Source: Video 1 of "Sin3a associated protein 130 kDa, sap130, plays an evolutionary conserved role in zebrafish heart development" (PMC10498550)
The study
The authors examine zebrafish carrying mutations in sap130a or sap130b, two genes for a protein of the chromatin-modifying SIN3A/HDAC complex, and test what these genes do in the embryonic heart.

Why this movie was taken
It is one of a set of live recordings of the beating ventricle at 48 hours post fertilization, used to estimate chamber size and pumping in controls and mutants. The embryo carries myl7:EGFP, which labels the heart with green fluorescent protein, shown here in greyscale. From the file order this is probably the non-mutant Tg(myl7:EGFP) control, but the file has no label and the genotype is not certain. The embryo was anaesthetised with Tricaine, embedded in agarose in lateral view and filmed by light sheet microscopy, single panel, 100 frames at 50–75 frames per second (about 1.3–2 s in all). No clock or scale bar is printed.

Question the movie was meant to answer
How do the shape and size of the ventricle change over the heartbeat in this embryo?

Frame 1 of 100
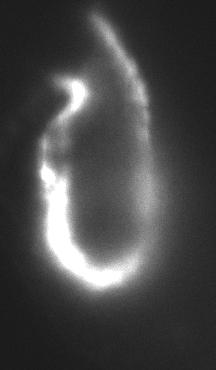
The ventricle of a two-day-old zebrafish heart is seen here in optical section. Its wall is a thin myocardial layer, only one or two cardiomyocytes thick at this age, and myl7:EGFP marks those cardiomyocytes. The endocardium lining them, the cardiac jelly between and the blood carry no label, so the dark interior is the lumen plus these unlabelled layers. At 48 hours, calcium activation spreads across the atrium, slows sharply at the atrioventricular canal and then crosses the ventricle (PMC2430899); calcium entry shortens the sarcomeres, and the chamber squeezes blood into the outflow tract. The recording tests how far this wall moves inward and back, from which chamber volume and ejected fraction can be estimated and compared with sap130 mutants.

At this moment the ventricle is probably contracted, late in ejection: muscle along one side and around the rounded end forms a thick, continuous band with few separate cells, as expected of crowded, shortened cardiomyocytes, and the cavity it encloses is narrow. One frame cannot fix the phase. At the other end the short wall folds inward, perhaps marking the junction with the atrium or outflow tract. The much brighter side need not be thicker muscle, since saturation and uneven focus could exaggerate it.

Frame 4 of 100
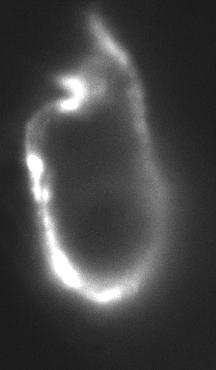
The ventricle finishes a contraction and then refills. Its cavity first shrinks to a small round pocket near the closed end, while labelled myocardium hazes over the middle, probably because the near or far wall is drawn into the optical section. The chamber then springs open within one frame step, wider and longer than at the start.

The bright wall is thick while the chamber is small and becomes a thin, beaded strip along much of its length once it widens, though it is still thick near the apex. That fits cardiomyocytes that shorten and thicken in systole, then stretch as calcium is cleared and atrial blood enters, though saturation exaggerates the thickness. The fold at the other end moves less and curls tighter, suggesting a more anchored junction.

In that step the chamber widens by about a quarter. Abrupt opening is plausible here: in zebrafish embryos of two to five days the ventricular wall moves faster in relaxation than in contraction (PMC2291041).

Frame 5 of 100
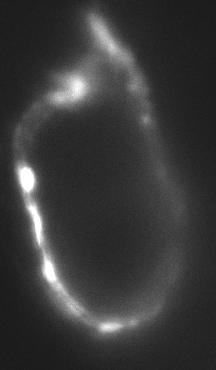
The ventricle is still filling, and its wall stretches further as it takes in blood. The rounded end, probably the apex, moves outward the furthest and both side walls spread, while the opposite end stays nearly in place. The chamber therefore lengthens away from an anchored base, but it widens by at least as large a proportion, roughly a fifth in this step, so it expands in all directions. At this age, filling is thought to depend largely on atrial contraction, but the atrium and blood flow are not visible here.

The labelled myocardium thins, and its bright thickenings near the apex shrink and separate. They are probably cardiomyocyte bodies joined by flattened, stretched cytoplasm, which would let a nearly single-layered wall expand by changing cell shape, though tissue shifting through the optical section could also alter them. The fold at the base now unrolls, as if filling pulls it open, but it barely travels.

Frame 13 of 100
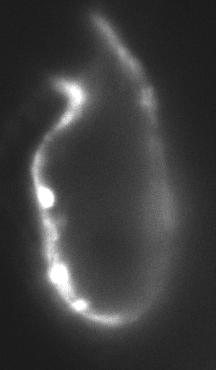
The ventricle completes its filling and enters its next contraction, which starts as narrowing. Its apex travels away from the base until about frames 8–9, hardly moving between those two, but over that same step both side walls already close in, by about a twentieth of the width. The chamber therefore narrows before it shortens, and the pause belongs to the apex rather than to the whole ventricle. It is too brief to read as an atrioventricular delay, and electrical activity and atrial motion are not shown. By frame 13 the chamber has lost about a quarter of its greatest width but only about an eighth of its length, and a large cavity remains, so systole is still incomplete.

One bright cardiomyocyte body serves as a landmark: it shifts apexward during filling and back toward the base during contraction, so the myocardium really lengthens and shortens. As the chamber shrinks, cells rebound from stretched to rounder profiles and bulge into the lumen, and the wall between them thickens, as expected of sarcomere shortening at constant cell volume. Movement through the optical section may add to this.

The basal fold stays nearly anchored while its neighbouring wall bends inward, leaving a flared lip that may belong to the atrioventricular canal.

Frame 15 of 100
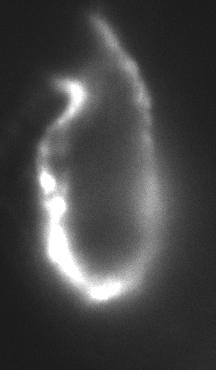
The ventricle is now in the fast phase of ejection, closing in from the sides while it also shortens. The apex is pulled toward the nearly stationary base, further in the second step than in the first, and both side walls move in, so the chamber loses about a sixth of its width and a tenth of its length. The cavity is clearly smaller but still open, so systole is unfinished.

The landmark cardiomyocyte on the brighter wall moves baseward about half as far as the apex. Its distances to the fold and to the apex both shrink, by roughly an eighth and just under a tenth, so the muscle on each side of it shortens. This is real local contraction, not just a shift of the heart, and probably reflects many sarcomeres shortening together as calcium rises. The apical cells thicken and their profiles merge, consistent with volume conservation, although saturation exaggerates this and hides their borders.

A faint second layer appears inside the upper part of this wall. It is probably obliquely cut myocardium drawn into the section rather than trabeculae, which usually form later (described at 72–96 hours in PMC2430899).

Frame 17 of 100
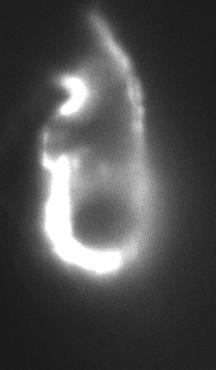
The ventricle nears the end of its contraction: the apex is still drawn toward the base, but the second step is less than half the first, so shortening is slowing. Separate cardiomyocyte bodies on the brighter wall merge into one thick band, as expected when neighbouring cells shorten and thicken together, although saturation hides their borders. Cells on the opposite wall also look more beaded toward the base.

The dark lumen shrinks to a round apical pocket, while faint myocardium hazes the middle, probably the near or far wall closing into the section. Blood may therefore remain outside this plane, and the section alone could misjudge ejection. The basal fold thickens and curls but barely travels, and the inner layer bridging it to the side wall fades, more like tissue crossing the section than a fixed structure.

This nearly repeats the small-pocket state of the first contraction. A beat of about 14–15 frames would mean over 200 beats per minute at the nominal frame rate, against about 137 reported in unanaesthetised embryos at 48 hours (PMC13262856), so the nominal timing probably makes every event look too fast.

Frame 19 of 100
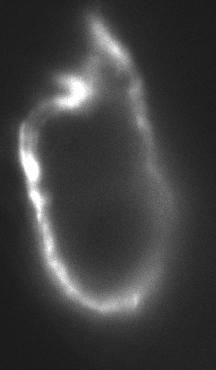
The ventricle turns from contraction to rapid filling, and relaxation begins unevenly along its wall. In the first step the apex moves only slightly outward and the chamber mostly widens, yet the basal part of the brighter wall already thins and its separate cardiomyocyte bodies reappear, while the apical muscle stays thick. This fits base-first relaxation, perhaps because muscle near the atrioventricular canal was activated earlier, although motion through the section could mimic it.

In the next step the whole chamber opens: the apex travels much further, both side walls spread and the wall thins to a strip. Calcium removal probably lets the muscle yield, with elastic recoil and inflowing blood stretching it. The myocardial haze clears from the lumen, suggesting the near and far walls also part. The basal fold stays anchored as the adjoining wall unbends into an arch.

The same abrupt opening occurred about 15 frames earlier, at the same phase, so it belongs to the beat itself rather than to irregularly skipped frames.

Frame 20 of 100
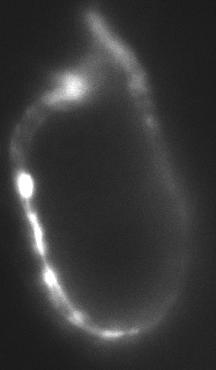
The ventricle keeps filling, and the stretch now resolves the apical muscle into cells. At frame 19 the apical wall was already thinned but still a continuous strip; it now divides into separate cardiomyocyte bodies joined by slender bridges. Because the basal wall separated earlier, this order supports base-first relaxation, although the earlier blur of the apex may partly reflect fast motion or defocus.

Along the brighter wall, the large landmark cell shifts apexward and the apex travels further, so the muscle itself lengthens. The arch between this cell and the basal fold also extends, probably because relaxed cells yield to incoming blood throughout the wall. The opposite wall bows outward and dims, consistent with thinning or with leaving focus.

The chamber widens by nearly a fifth, somewhat more than its proportional gain from basal fold to apex. The fold uncurls but barely travels, as it did about 15 frames earlier, indicating that the base deforms similarly each beat while staying anchored.

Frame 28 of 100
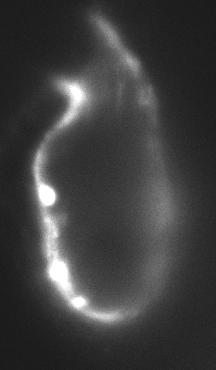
The ventricle finishes filling, holds its greatest length at about frames 23–24, probably end-diastole, and contracts again. That peak comes about 15 frames after the last, so the rhythm is regular.

The reversal is not simultaneous. The basal part of the brighter wall, beside the fold, starts moving inward by frame 23, when the apex has just reached full extension, so the chamber narrows before it shortens. This could mean that muscle near the atrioventricular canal is activated first, matching its earlier relaxation, but late filling or sideways movement of the heart could also produce it. Shortening then starts gently and quickens after frame 25, as expected while calcium-driven force builds.

The landmark cardiomyocyte turns baseward, rounds up and bulges into the lumen, and the muscle beyond it broadens. A brighter body appears there by frame 27, perhaps a cell entering the section, so I would not measure shortening from it. The fold re-forms its hooked lip as the adjoining arch straightens, showing that the base bends again while staying anchored.

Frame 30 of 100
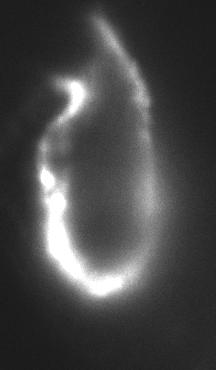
The ventricle is in rapid ejection again, 15 frames after the same phase of the last beat. The apex is drawn toward the nearly fixed base, at least as far in the second step as in the first, so shortening is still fast, probably as more sarcomeres develop force. The landmark cardiomyocyte also travels baseward, but less than the apex, so the muscle on both sides of it shortens.

The apical myocardium changes most. A thin arc thickens and brightens near its tip, then joins the neighbouring cell bodies in one band. Shortening at constant volume would do this, but so sudden a brightening probably also includes labelled muscle entering the section, and saturation hides cell borders. The faint inner layer near the base returns at this same phase, supporting repeatable movement of obliquely cut wall.

The opposite wall also closes in, and the chamber narrows by about a fifth while it shortens by about a tenth, so ejection here is more transverse than lengthwise, although that wall's blur limits the estimate.

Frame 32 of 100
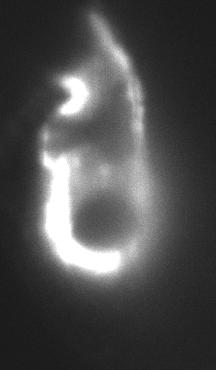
The ventricle approaches its third end-systole, again about 15 frames after the last. The apex moves baseward less than half as far in the second step as in the first, so shortening is slowing, probably as the cardiomyocytes near their shortest length and force begins to fall.

The brighter wall shortens and thickens into one band while its outer surface stays nearly still. The small basal cell body moves baseward, but the band beside it jumps even further and comes to lie on its inner side. That probably combines crowding of shortened cells with obliquely cut muscle entering the section, so the landmark cell is harder to follow here. The wall between band and fold stays thin and dim, yet the small body closes about a fifth of its distance to the fold, so this stretch probably contracts too and may look dim because it leaves focus.

The haze now occupies only mid-chamber, with a darker cavity on its basal side as well as the apical pocket. The near or far wall therefore probably bulges inward locally, rather than closing the whole chamber.

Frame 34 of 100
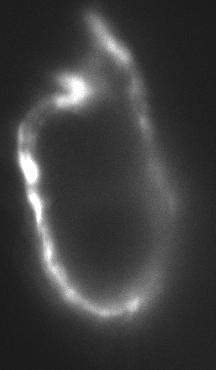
The ventricle passes from end-systole into rapid filling, repeating the base-first opening of the previous beat 15 frames earlier. In the first step the apex moves outward only modestly and its muscle stays a thick, continuous band, while the basal landmark cell hardly moves and the band beside it breaks into small bodies. That basal stretch dims but stays nearly as wide as before. Relaxing cells should stretch thin, not simply lose EGFP signal, so some labelled muscle probably left the section; this weakens my reading of basal dimming as proof of earlier relaxation.

In the second step the walls spread and the apex travels nearly three times as far, probably as calcium removal, recoil and incoming blood act together. The landmark shifts apexward much less than the apex, so the muscle beyond it lengthens as the band stretches into a thin, beaded strip. The wall between the landmark and the fold stretches by at least as large a proportion, because it bows outward as it reopens into an arch. The mid-chamber haze fades to a weak strip, then vanishes, suggesting that the inward-bulging near or far wall withdraws. The basal fold stays anchored.

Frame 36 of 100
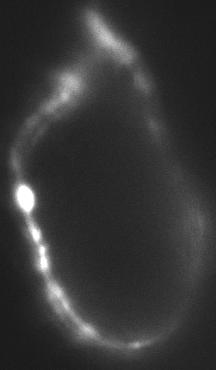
The ventricle is in later filling: it still expands, but more slowly. The apex moves away from the base only about half as far in the second step as in the first, and the opposite wall keeps bowing outward. The initial release of contraction is probably giving way to slower stretching by incoming blood.

The site of lengthening also shifts. The landmark cardiomyocyte lagged behind the apex at first, but now moves apexward nearly as far, so the muscle beyond it barely lengthens while the arch between it and the basal fold keeps extending. Part of that gain is the fold unrolling into a straighter strip. This late basal stretch weakens my simple base-first relaxation reading, though stretch also depends on load and stiffness.

The landmark stays compact while its apical neighbour, a continuous rod one frame earlier, resolves into separate thickenings. Thin cell portions may take most of the strain, although tissue shifting through the section could also split the rod.

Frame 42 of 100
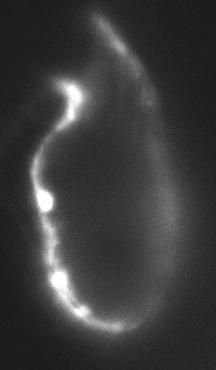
The ventricle completes filling and enters its next contraction, reaching greatest length at frames 38–39, probably end-diastole and again 15 frames after the last. It narrows before it shortens: the basal brighter wall moves inward while the apex still extends, and the fold re-forms its hook by frame 38. The opposite wall then closes in, slowly at first and faster after frame 40. Once both walls converge, sideways drift alone cannot explain the narrowing, although it could still contribute to the first step. This supports base-first activation, without proving it.

By frame 42 the cavity has narrowed by roughly a fifth from its longest state but shortened by only about a tenth, so early ejection is mainly transverse, allowing for the opposite wall's blur.

The landmark cardiomyocyte, drawn into a teardrop at full stretch, rounds up as its neighbours merge, consistent with shortening. A bright body reappears farther apically at the same phase as last beat, so it is probably a cell regularly carried into the section.

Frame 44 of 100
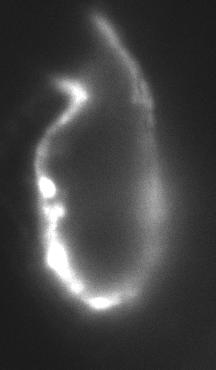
The ventricle is now ejecting on all sides: the apex is drawn baseward in two nearly equal steps while the opposite wall moves in. Shortening is now under way along with the narrowing, though the cavity still narrows by at least as large a fraction as it shortens.

The landmark cardiomyocyte moves baseward about half as far as the apex. Its distances to both the fold and the apical tip shrink by roughly a tenth, so force is probably developing along the whole brighter wall. The apical cells broaden and merge and the tip brightens, as in the last beat. A body also appears on the luminal side just beyond the landmark, probably a crowded cell bulging inward or entering the section.

The fold pushes toward the opposite wall, narrowing the basal passage. If this is the atrioventricular canal, that could limit backflow, but flow is unseen. A faint second layer lies along the base of the opposite wall here, as brief as the one seen inside the brighter wall in earlier beats, so both are probably obliquely cut muscle.

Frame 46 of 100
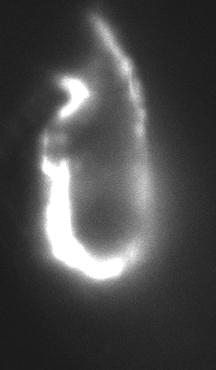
The ventricle continues ejecting toward end-systole: the apex moves baseward in two substantial steps, the second slightly smaller, while the opposite wall closes in. The cavity loses roughly a fifth of its width and nearly as much length, so shortening is probably starting to slow as the cardiomyocytes approach their shortest length.

The landmark cardiomyocyte also moves steadily baseward, so its distance to the fold shrinks by about a fifth, but its distance to the apex by well under a tenth. The dim basal stretch therefore probably contracts strongly, although bending or motion through the section could add to this.

Apical cells merge into one thick band. Its luminal end suddenly overtakes the landmark, so obliquely cut muscle probably enters the section, as last beat. Mid-lumen haze begins to return. The opposite basal wall sharpens into beaded cells, and a faint inner layer now lies beside the brighter wall too, at the same phase as in earlier beats.

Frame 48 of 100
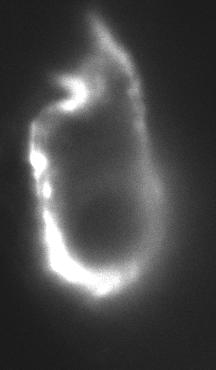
The ventricle reaches end-systole at frame 47, again 15 frames after the last, then begins relaxing in a single step. Its final shortening is small: the apex barely moves baseward, while myocardial haze crosses mid-chamber and leaves a round apical pocket, probably because the near or far wall bulges into the section.

The haze then almost vanishes as the opposite wall bows outward and the apex moves away. The cavity widens proportionally far more than it lengthens, so initial opening is mainly transverse, mirroring the early narrowing. Calcium removal probably releases the muscle while recoil and inflow part the walls.

On the brighter wall, the outer surface moves little except near the landmark cardiomyocyte, so much of the added width comes from thinning of its band. The basal part resolves into separate bodies while the apical muscle stays thick and continuous. This repeats the base-first pattern, but muscle leaving the section could exaggerate both the thinning and the width gained. The fold remains anchored.

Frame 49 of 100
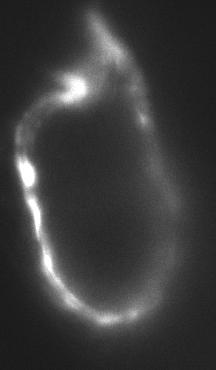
The ventricle enters its fastest filling, and the apical muscle that was still thick one frame ago now lets go. The apex travels far from the nearly fixed fold while both side walls spread; the chamber widens by about a quarter and lengthens by about a seventh, so the mainly transverse first opening becomes expansion in all directions, though width still gains more. Calcium removal, elastic recoil and inflowing blood probably act together.

The apical band becomes a thin strip of elongated cardiomyocyte bodies joined by narrow bridges. Its thickness falls by about half, yet the wall from the landmark cell to the apex lengthens by only about a tenth to a fifth. Stretch around the chamber, unseen in this plane, could supply the difference, as could reduced saturation or muscle leaving the section.

From fold to landmark, the wall gains about a third as it unbends into an arch, so the basal wall stretches strongly even though the landmark itself travels much less than the apex. The last mid-chamber haze clears, which fits the near or far wall withdrawing.

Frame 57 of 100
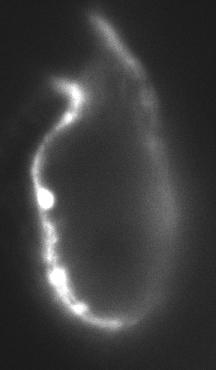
The ventricle finishes filling, holds its greatest length at about frames 52–53, probably end-diastole, and contracts on the same 15-frame rhythm. The basal brighter wall moves inward by frame 52, but the opposite wall moves outward by a similar amount, so this first step is probably sideways displacement or late filling. That weakens my earlier use of this step as evidence for base-first activation. True narrowing appears by frame 53, when both walls converge while length barely changes.

By frame 57 the cavity has narrowed by roughly a quarter but shortened by only about an eighth, so early ejection is again mainly transverse, allowing for the opposite wall's blur. Circumferential contraction could produce this, but fibre direction is not visible.

The landmark cardiomyocyte, teardrop-shaped at full stretch, rounds up against the lumen. The slender beads beyond it crowd into a broader, scalloped strand, as expected if cells shorten at constant volume, although tissue entering the section may add to it. The bright body farther apically reappears on schedule, and the fold re-forms its hook.

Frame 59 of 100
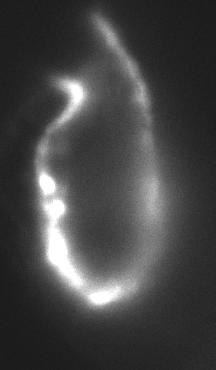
The ventricle is in mid-ejection, one 15-frame cycle after the same phase of the last beat. The apex moves baseward in two nearly equal steps toward an almost stationary fold, while both side walls close in. The chamber shortens by about a tenth and narrows by about a sixth, so contraction now acts in both directions but still more across than along, probably with many cardiomyocytes developing force together.

The landmark cardiomyocyte moves baseward about half as far as the apex, so muscle on both sides of it shortens. Beyond it, a faint luminal bump becomes a compact bright body while the adjoining rod condenses, which fits crowded cells rounding inward. However, the larger apical body swells abruptly in the first step with little shortening beside it, so saturation or labelled muscle entering the section must contribute.

The opposite wall sharpens and brightens as it converges, probably moving into focus. A second layer at its base appears for only one frame, then haze appears inside the brighter wall's arch, favouring obliquely cut muscle over a fixed inner layer.

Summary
The ventricle fills and ejects in a very regular cycle of about 14.7 frames, nominally 0.2–0.3 s, and keeps that rhythm to frame 100. That is roughly 200–300 beats per minute, against about 137 reported at 48 hours (PMC13262856), so the nominal frame rate needs checking; the regularity argues against randomly dropped frames. My notes run to frame 59. End-systole falls near frames 2–3, 17, 32 and 47, and greatest length near 8–9, 23–24, 38–39 and 52–53.

During ejection, cardiomyocytes marked by myl7:EGFP thicken and crowd into a band as the apex is drawn toward a nearly anchored base. The chamber narrows first, then shortens too. Reopening takes about five or six frames, contraction eight or nine; faster relaxation than contraction is also reported in other zebrafish embryos (PMC2291041). The basal part of the brighter wall thins before the apical band, and the cells stretch into a thin, beaded strip. Calcium-driven sarcomere shortening, calcium removal, recoil and atrial inflow probably explain this, but calcium, blood and atrium are unseen. The first frame is late systole.

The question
The movie answers this partly. Ventricular shape change is clear and repeatable: a long, wide, open cavity at frames 23–24, 38–39 and 52–53 becomes a thick-walled chamber with a round apical pocket at 17, 32 and 47. From fullest to smallest, the chamber loses about 30% of its fold-to-apex length and about 45% of its width, measured between the walls. Both repeat closely in every beat. By early ejection (42, 57) it has already narrowed by a fifth to a quarter but shortened by only about a tenth. The basal passage between fold and opposite wall also narrows to nearly half.

Absolute size and ejected fraction remain uncertain. There is no scale bar, one wall is saturated and the other blurred, and mid-chamber haze shows that myocardium outside the plane matters. With the genotype unconfirmed and no mutant shown, the movie says nothing about sap130.

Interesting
The ventricle narrows before it shortens (8–9, 37–40, 52–55) and first reopens transversely (17–18, 32–33, 47–48). Circumferentially arranged contractile fibres or base-to-apex activation could produce this. I am fairly sure of the pattern, less of the cause. Calcium or voltage imaging with phase-matched volumetric light sheet, plus sarcomere staining, would separate them.

The brighter wall relaxes unevenly. Basal cells separate while apical muscle stays thick (18, 33, 48), and thin bridges between cell bodies seem to take much of the stretch. This could reflect activation order or regional stiffness. I am moderately sure of the order but not of the strain, because tissue crosses the section. Mosaic membrane labelling tracked in three dimensions, with a sarcomere reporter, would test it.

At end-systole, haze crosses mid-chamber but leaves an apical pocket (17, 32, 47). The near or far wall may bulge inward locally, leaving residual blood at the apex. I am fairly sure it recurs, unsure of its source. Volumetric imaging with labelled red cells would show it.

